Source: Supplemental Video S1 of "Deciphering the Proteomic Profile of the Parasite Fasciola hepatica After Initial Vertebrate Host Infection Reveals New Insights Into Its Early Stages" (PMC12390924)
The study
The authors infect C57BL/6 mice by mouth with 200 metacercariae (the infective stage) of the liver fluke Fasciola hepatica, collect juvenile worms from the peritoneal cavity at 24 h and from the liver at 8 days after infection, and compare their proteins with those of newly excysted juveniles kept 3 h in vitro.

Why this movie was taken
It is one of two videos made to check the condition of juvenile worms after collection from mice, before protein extraction. Worms were placed on a plate in PBS and watched under a stereomicroscope. It is a single panel of transmitted light with no stain or fluorescent marker; the bright disc is the field of view. The caption does not say which stage is shown; from the file order it is probably the 24 h peritoneal stage, but this is unsure. The frames have no labels, clock or scale bar, and the frame interval and playback speed are not stated.

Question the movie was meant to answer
Does a juvenile fluke collected from a mouse show motility, and if so, of what kind?

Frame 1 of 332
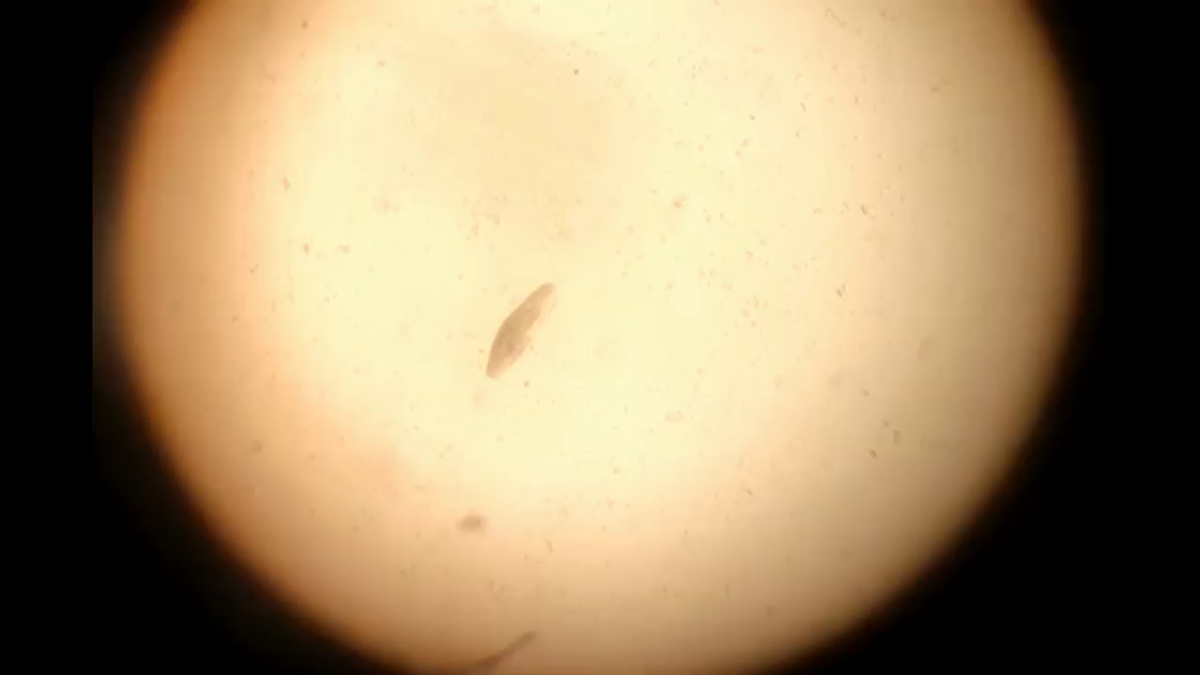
A single juvenile liver fluke, taken from a mouse and placed in PBS, is being tested for whether its neuromuscular system still works. In *Fasciola*, a living syncytial tegument covers circular, longitudinal and diagonal muscle wrapped around a cell-filled parenchyma, which acts as a hydrostatic skeleton; in trematodes generally, dorsoventral fibres also cross the body inside and can flatten it (PMC4571110). Circular muscle thins and lengthens the body, and longitudinal muscle shortens and widens it. Healthy newly excysted juveniles are known both to contract in length on the spot and to crawl forward (PMC13722327). Glycogen in the parenchyma fuels early invasion, but these stores are estimated to run out within about 12 h of infection, when the juvenile must begin to replenish them (PMC5880117). Movement here would show that muscle, nerve and energy supply survived collection, and that the proteins come from a live worm.

The fluke now holds a moderately extended, slightly curved spindle, a few times longer than wide, with a continuous outline and no obvious rupture. The denser body interior is probably parenchyma and gut, seen only by absorption and scattering of light. Suckers are not resolved, so I cannot say which tapered end is the head. One frame cannot separate active muscle tone from a resting or dead posture. The surrounding specks are probably host cells or debris, and the elongated object at the field edge could be another worm or debris.

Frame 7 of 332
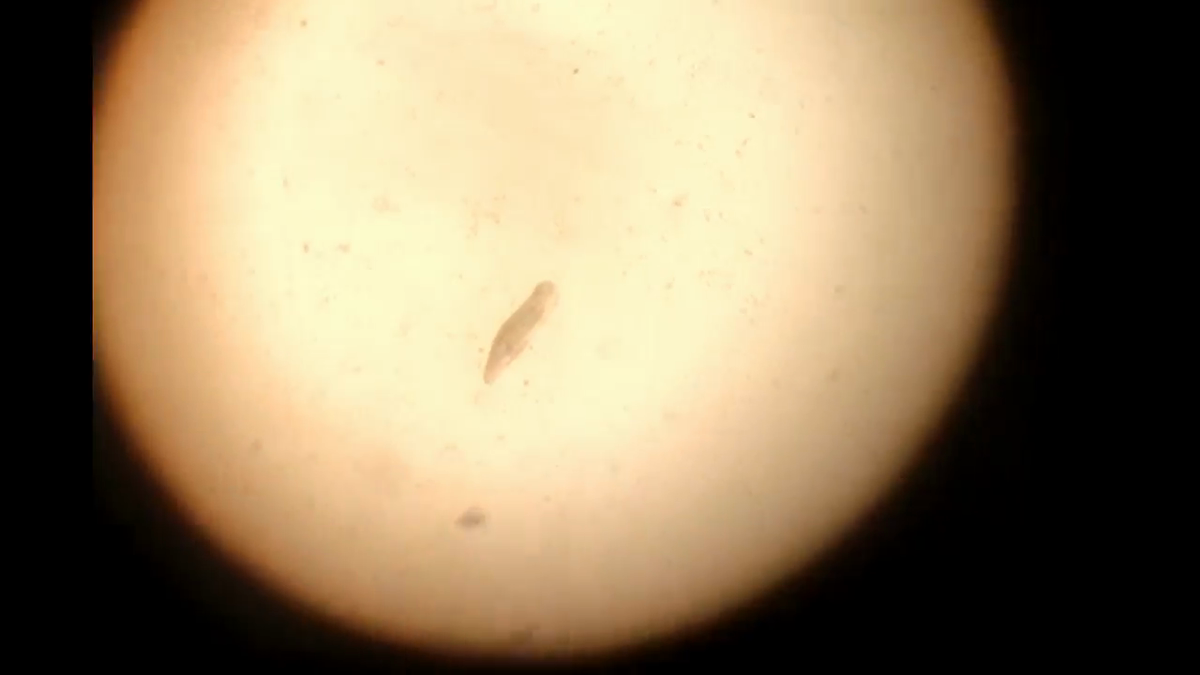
The fluke is probably contracting muscle in its body wall: its outline changes locally while the specks around it hold their positions, so drift of the worm or plate does not explain this. It lengthens by about 8%, almost all of it at the narrow end opposite the forming knob, which narrows to a paler, sharper tip as it reaches out. The other end hardly advances, but becomes a small rounded knob with a slight waist behind it. The shifting edge of the bright field is optical.

Local circular-muscle contraction would squeeze the nearly constant-volume parenchyma and push tissue toward the reaching tip, and the paler tip fits thinner tissue there. The outline also grows in area, which squeezing alone would not produce, so some flattening or a slight roll probably contributes. The knob could be the oral cone, but no sucker is resolved, so the head remains unassigned. This is early, tentative evidence of a live neuromuscular system; the fluke has not yet crawled anywhere.

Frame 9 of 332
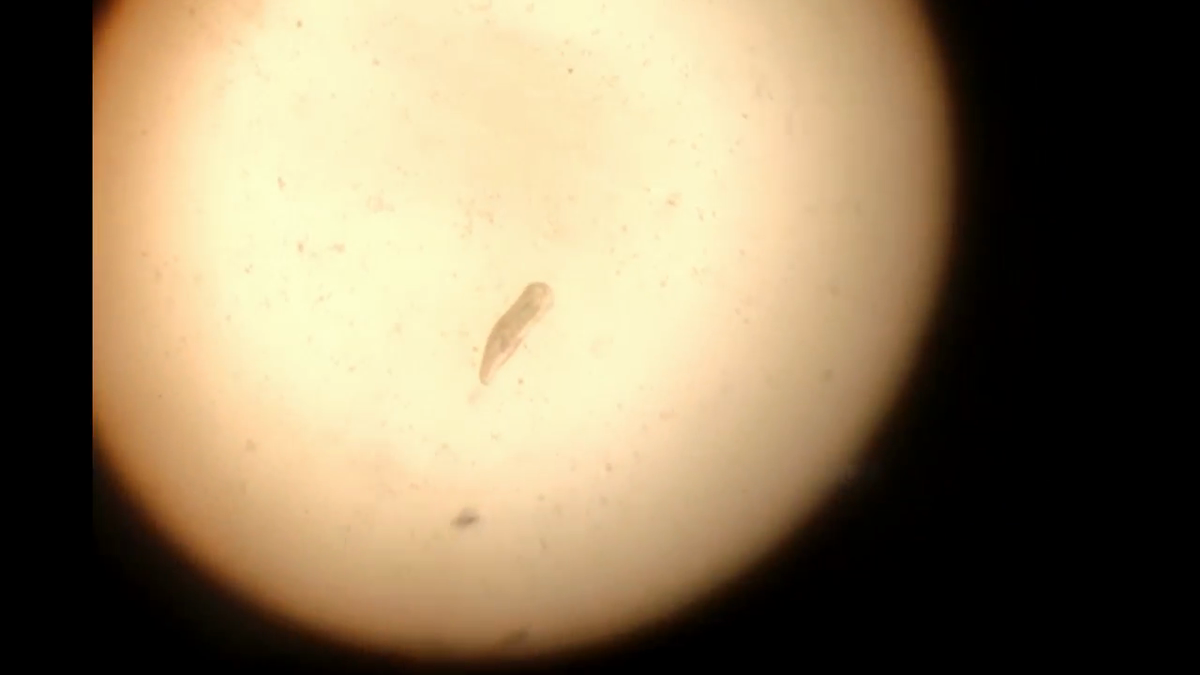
The fluke is reshaping its two ends differently without moving along, as expected if its body-wall muscle works region by region. The knobbed end swells into a broader, blunt cap and loses most of the waist behind it, while the opposite end becomes slimmer and slightly more curved. Overall length barely changes. The worm and the surrounding specks shift together by a small amount, so that displacement belongs to the view and is not crawling.

Circular muscle has probably relaxed around the waist, perhaps with local longitudinal shortening, letting parenchyma fill the blunt end. Continued circular contraction would keep the other end thin, and uneven longitudinal tone between its sides would bend it. Because the waist formed and then faded, it looks like a passing contraction and not a fixed anatomical neck. A small pale spot with a darker edge now shows inside the blunt cap. It could be the cup of an oral sucker, but a terminal excretory pore or a brighter patch of thin tissue would look the same, so the head remains unassigned. A slight roll or focus change remains possible.

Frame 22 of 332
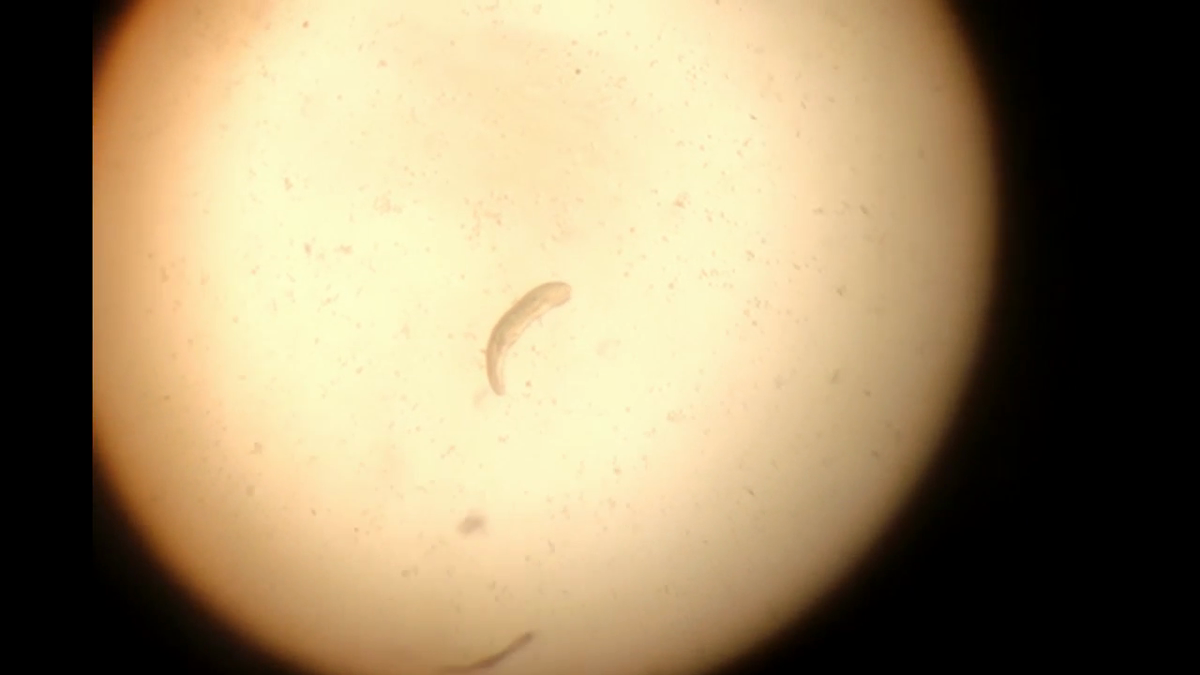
The fluke now goes through a clear cycle of bulging and then extending, which is much stronger evidence of working body-wall muscle than the earlier small changes. The blunt end first stays wide and club-like while the other end stays thin and bends. The whole body then slims, lengthens by roughly a fifth along its curve, and arches into a C. Both tips move outward relative to the surrounding specks, the formerly blunt end further, while the midbody stays nearly in place.

Circular muscle probably contracts around the swollen end, squeezing parenchyma lengthwise as longitudinal muscle relaxes. Stronger longitudinal tone on the inner side would then bend the body. The bulge thinning as the worm lengthens fits tissue being redistributed at nearly constant volume, and a roll or focus change alone is now unlikely. This looks like the extension phase of creeping, but no anchoring or net travel is visible, and the head remains unassigned.

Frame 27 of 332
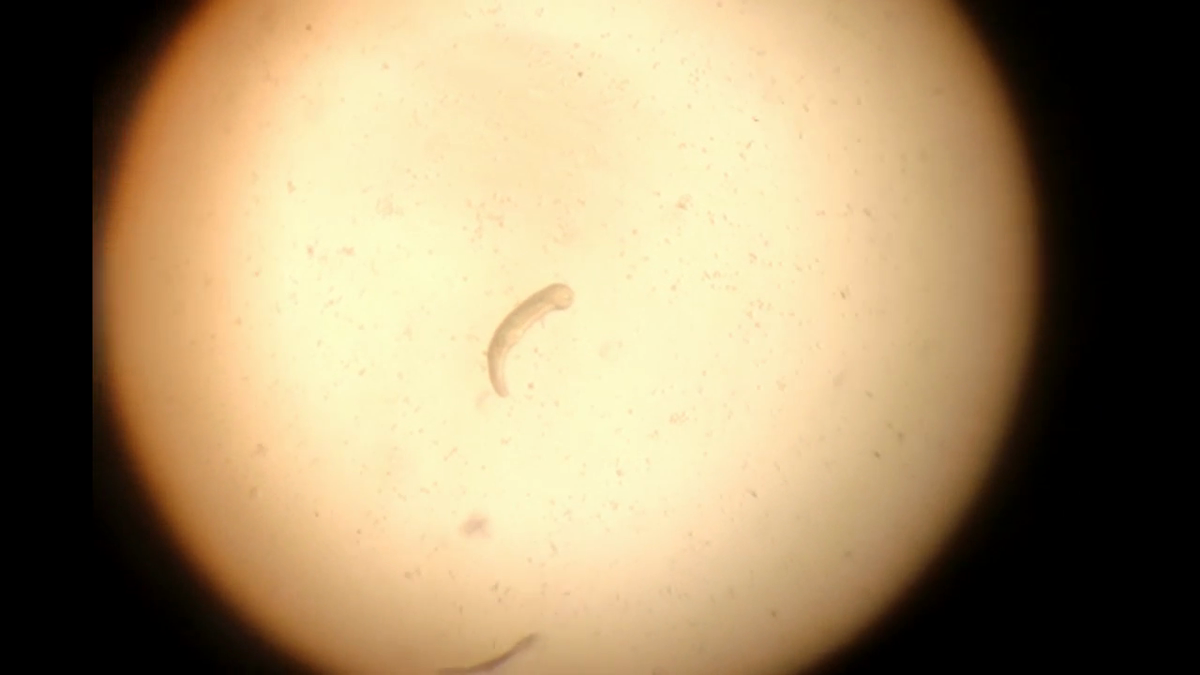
The fluke is holding its extended, arched posture while it reshapes mainly its broader tip, so the large extension has paused. The small displacement of the whole worm matches that of the nearby specks, so it has not crawled. Sustained tone in the circular muscle, with stronger longitudinal tone along the inner side of the arch, would keep the body slim and bent. A passive pause after the extension would look the same over so short an interval.

The broader end rounds progressively into a small cap with a paler, roughly circular centre, while the thinner end barely changes. Local muscle at the tip is probably relaxing or shortening lengthwise, letting tissue round out there. The pale circle could be the oral sucker turning into view, which modestly revives the idea that this end is the head. However, no clear sucker rim is resolved, and a slight roll or focus change could produce the same appearance.

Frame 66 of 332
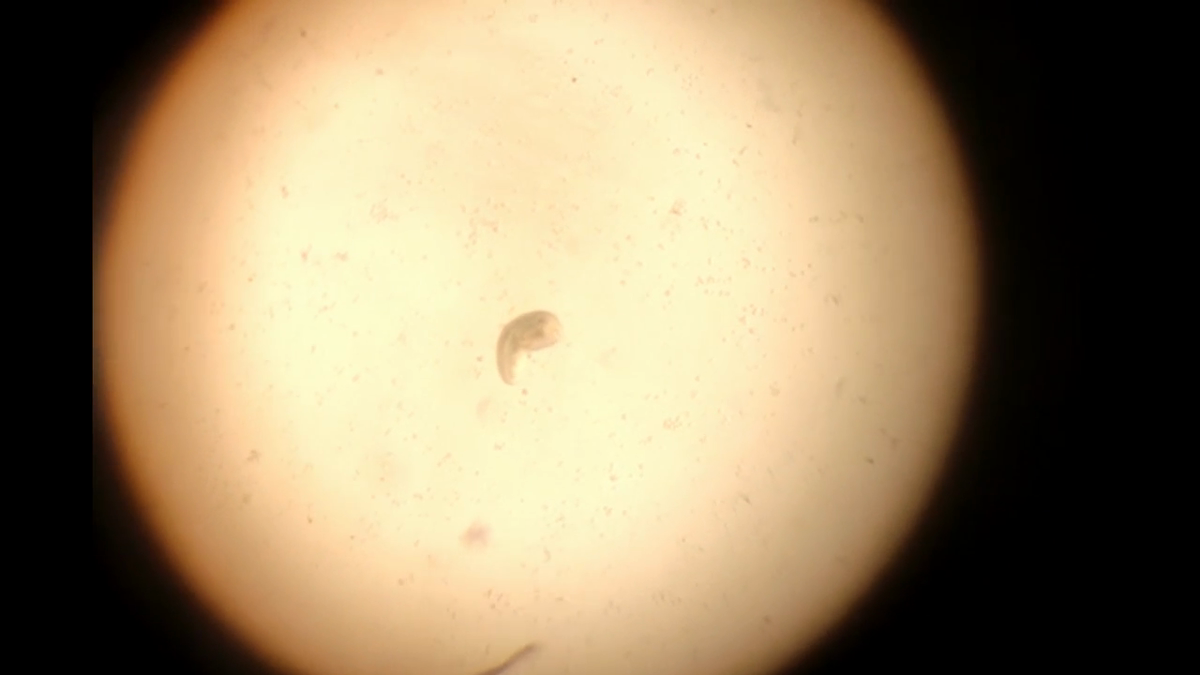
The fluke completes the other half of the cycle: it shortens strongly, curls, then begins to reopen. The broader half thickens and darkens first, as a deeper layer of parenchyma should. The whole body then draws into a stout, nearly closed horseshoe, not much more than half its extended length, and stays there briefly. Longitudinal muscle probably contracts along the body, most strongly on the inner side of the bend, while circular muscle yields and lets the displaced tissue widen the worm.

Reopening is uneven: the broader end pushes out first with a small knob, then swells again, while the thinner end lengthens and straightens. This reversal argues against passive curling or simple recoil and favours regional neuromuscular control.

Measured against the specks, the body's centre shifts by only about 5% of its extended length and both tips have pulled back toward it, so shortening yields no net travel. The suckers may lack grip, or a sucker may be holding the middle of the body in place; the movie does not show which. During reopening, the tip of the broader end carries a small pale ring with a dark edge. It could be an oral sucker or an excretory pore, so the head is still not settled.

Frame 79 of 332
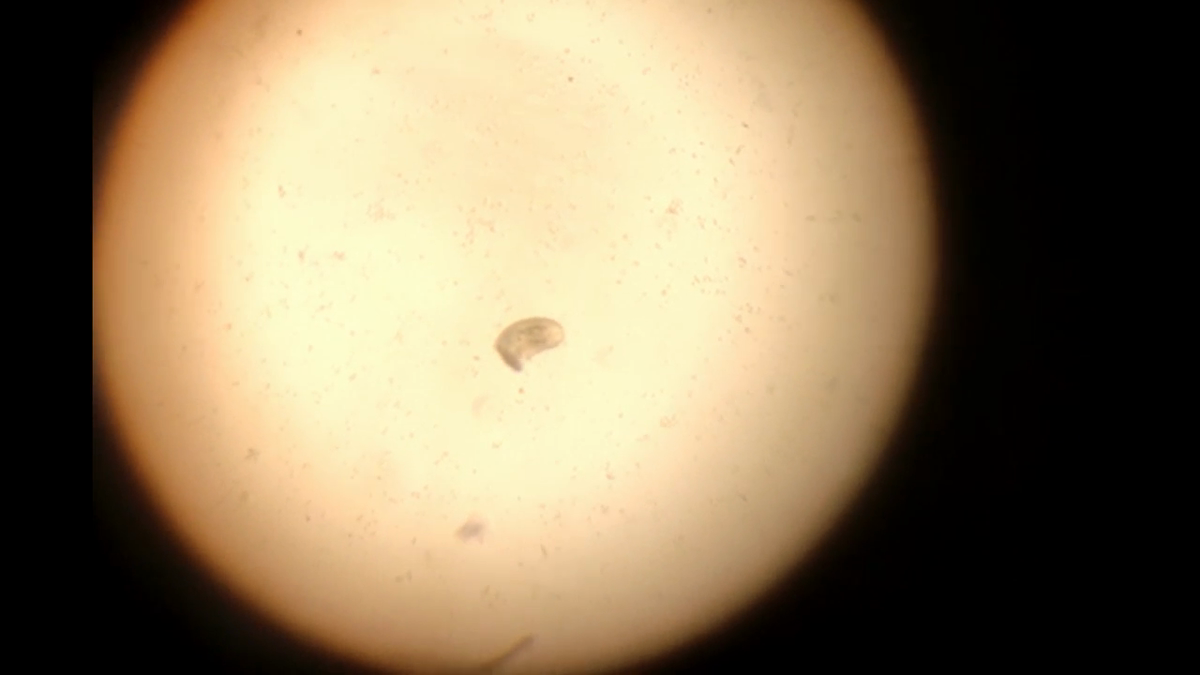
The fluke runs a second full extension and contraction cycle, so its body-wall muscle is working repeatedly, and this cycle is quicker than the first. The broader end pushes out first, then the thinner half swings outward until the body is tapered and only gently bent. It pauses only briefly before it thickens, bends again and draws into a stout bean. Because the bend opens so far at extension, the curvature is not a fixed posture. Longitudinal tone on the inner side probably relaxes, then returns as both halves shorten.

The thinner end retracts furthest, into a short, dark, hooked stub, probably because longitudinal contraction packs its tissue into a thicker light path. At full extension the broader end is pale and slightly hollowed at its tip, with two darker lengthwise streaks behind it that could be paired gut caeca. The hollow could be a sucker or another terminal opening. Against the specks, the outer side of the bend hardly moves, so the cycle again produces no clear travel. Sucker attachment and the position of the head remain unresolved.

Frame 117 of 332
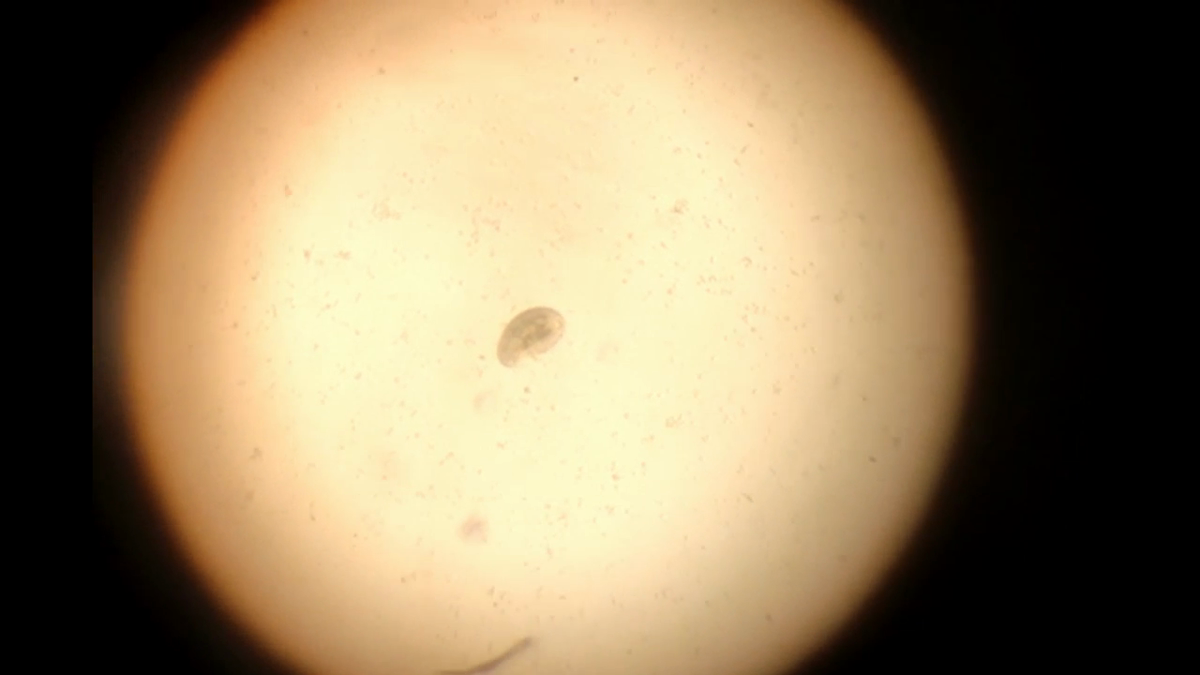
The fluke completes a third extension and contraction cycle, so its neuromuscular system keeps firing without any visible stimulus, though at irregular intervals. It first draws in tighter, then both ends push out within a few frames into a bent arch about 60% longer. Shortening takes about four times as long: the arch closes gradually and the worm ends as a compact oval with only a small notch on its inner side. Circular muscle probably drives the fast lengthening, and longitudinal muscle then shortens the body more gradually. This arch is shorter and broader than the previous extension and stays strongly bent, so the inner longitudinal tone probably never fully relaxed and cycles vary in form.

The outline also covers much more area at extension than lengthening at constant volume would give, so the worm probably flattens, perhaps with dorsoventral muscle, while its dark end unfolds. The dark stub disappears on extension and does not return, which supports packed or folded tissue over fixed pigment. Darkness now gathers in the mid-body inside a paler rim, probably crowded parenchyma and gut. Against the specks, the worm shifts by well under a tenth of its extended length, so this remains movement without clear crawling.

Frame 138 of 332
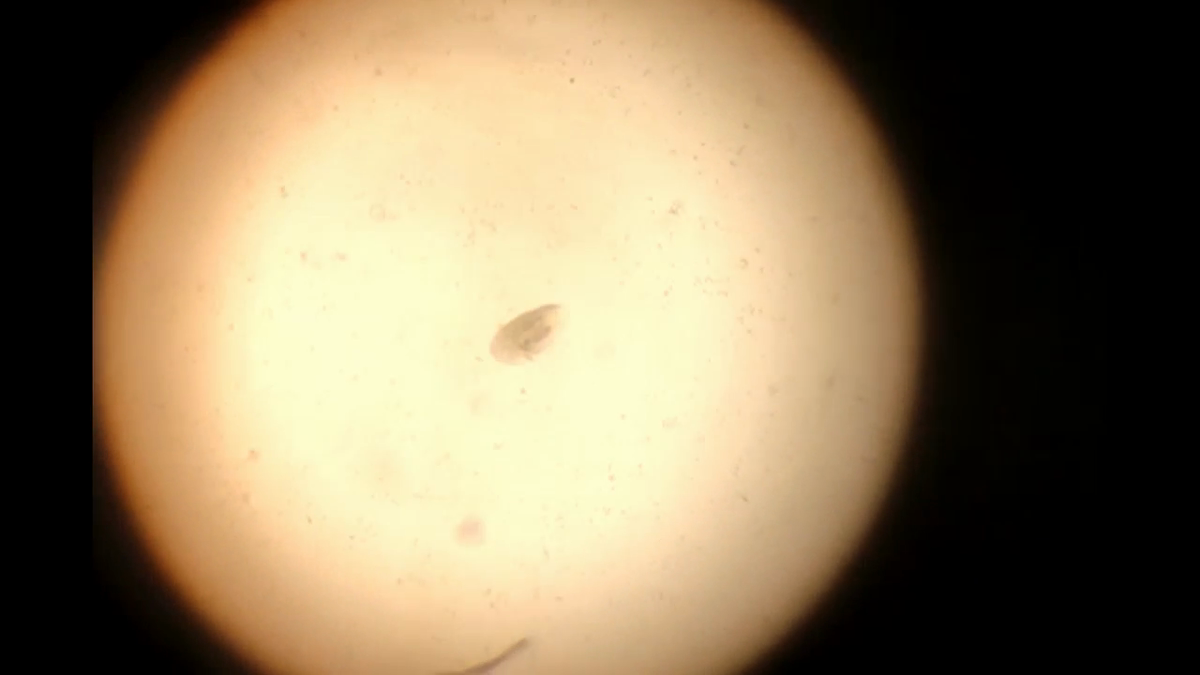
The fluke stays strongly contracted for most of this interval, then begins to reshape its two ends in opposite ways. Longitudinal muscle probably holds most of the shortening, because the body stays a compact oval with little change until late. This hold is longer than the pauses at full contraction in earlier cycles, but the late change shows that the worm has not stopped moving.

The end that was wide and rounded then narrows to a slightly hooked tip, while the opposite end broadens into a pale, blunt lobe and the notch beside it mostly fills. Local circular contraction at the narrowing tip probably pushes parenchyma toward a relaxing opposite end, and the blunt lobe pales as its tissue spreads thinner. The body lengthens only slightly, so this is redistribution rather than a new full extension. A roll about the long axis could contribute. The worm keeps its place among the specks, so there is still no crawling.

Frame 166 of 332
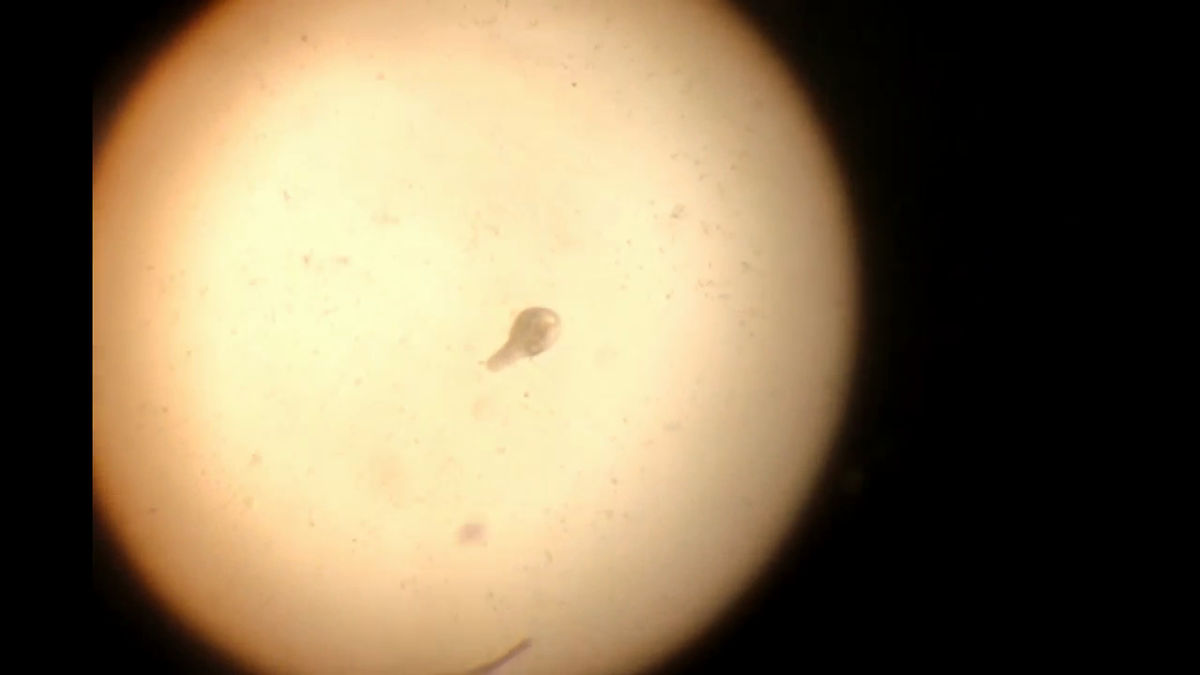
The fluke runs a fourth extension, then squeezes its body contents toward one end, so its muscle is working as separate front and rear regions. The blunt lobe first flattens and darkens as the body shortens by nearly a fifth, probably as longitudinal muscle packs its tissue. The body then slims into a nearly straight rod over half as long again, and that darkness clears, as it did with the earlier dark stub. Finally the formerly hooked end swells into a dark, rounded bulb, while the former lobe becomes a narrow, pale neck. Sustained circular tone probably keeps the neck thin, while longitudinal contraction shortens the other half and gathers parenchyma there.

The neck pulls back by about a tenth of the extended length as the bulb forms, so the squeeze does not push it further out. Its tip looks flared only where it passes fixed specks. A slender, mobile forebody would suit this neck, because in trematodes the region ahead of the ventral sucker is the one specialised for locomotion (PMC4571110). Against that, the bulb's outer end shows a pale notch at full extension that closes into a bright, dark-rimmed spot, which could be an oral sucker or an excretory pore. The head therefore remains unassigned, and the bulb end barely moves, so there is no clear crawling.

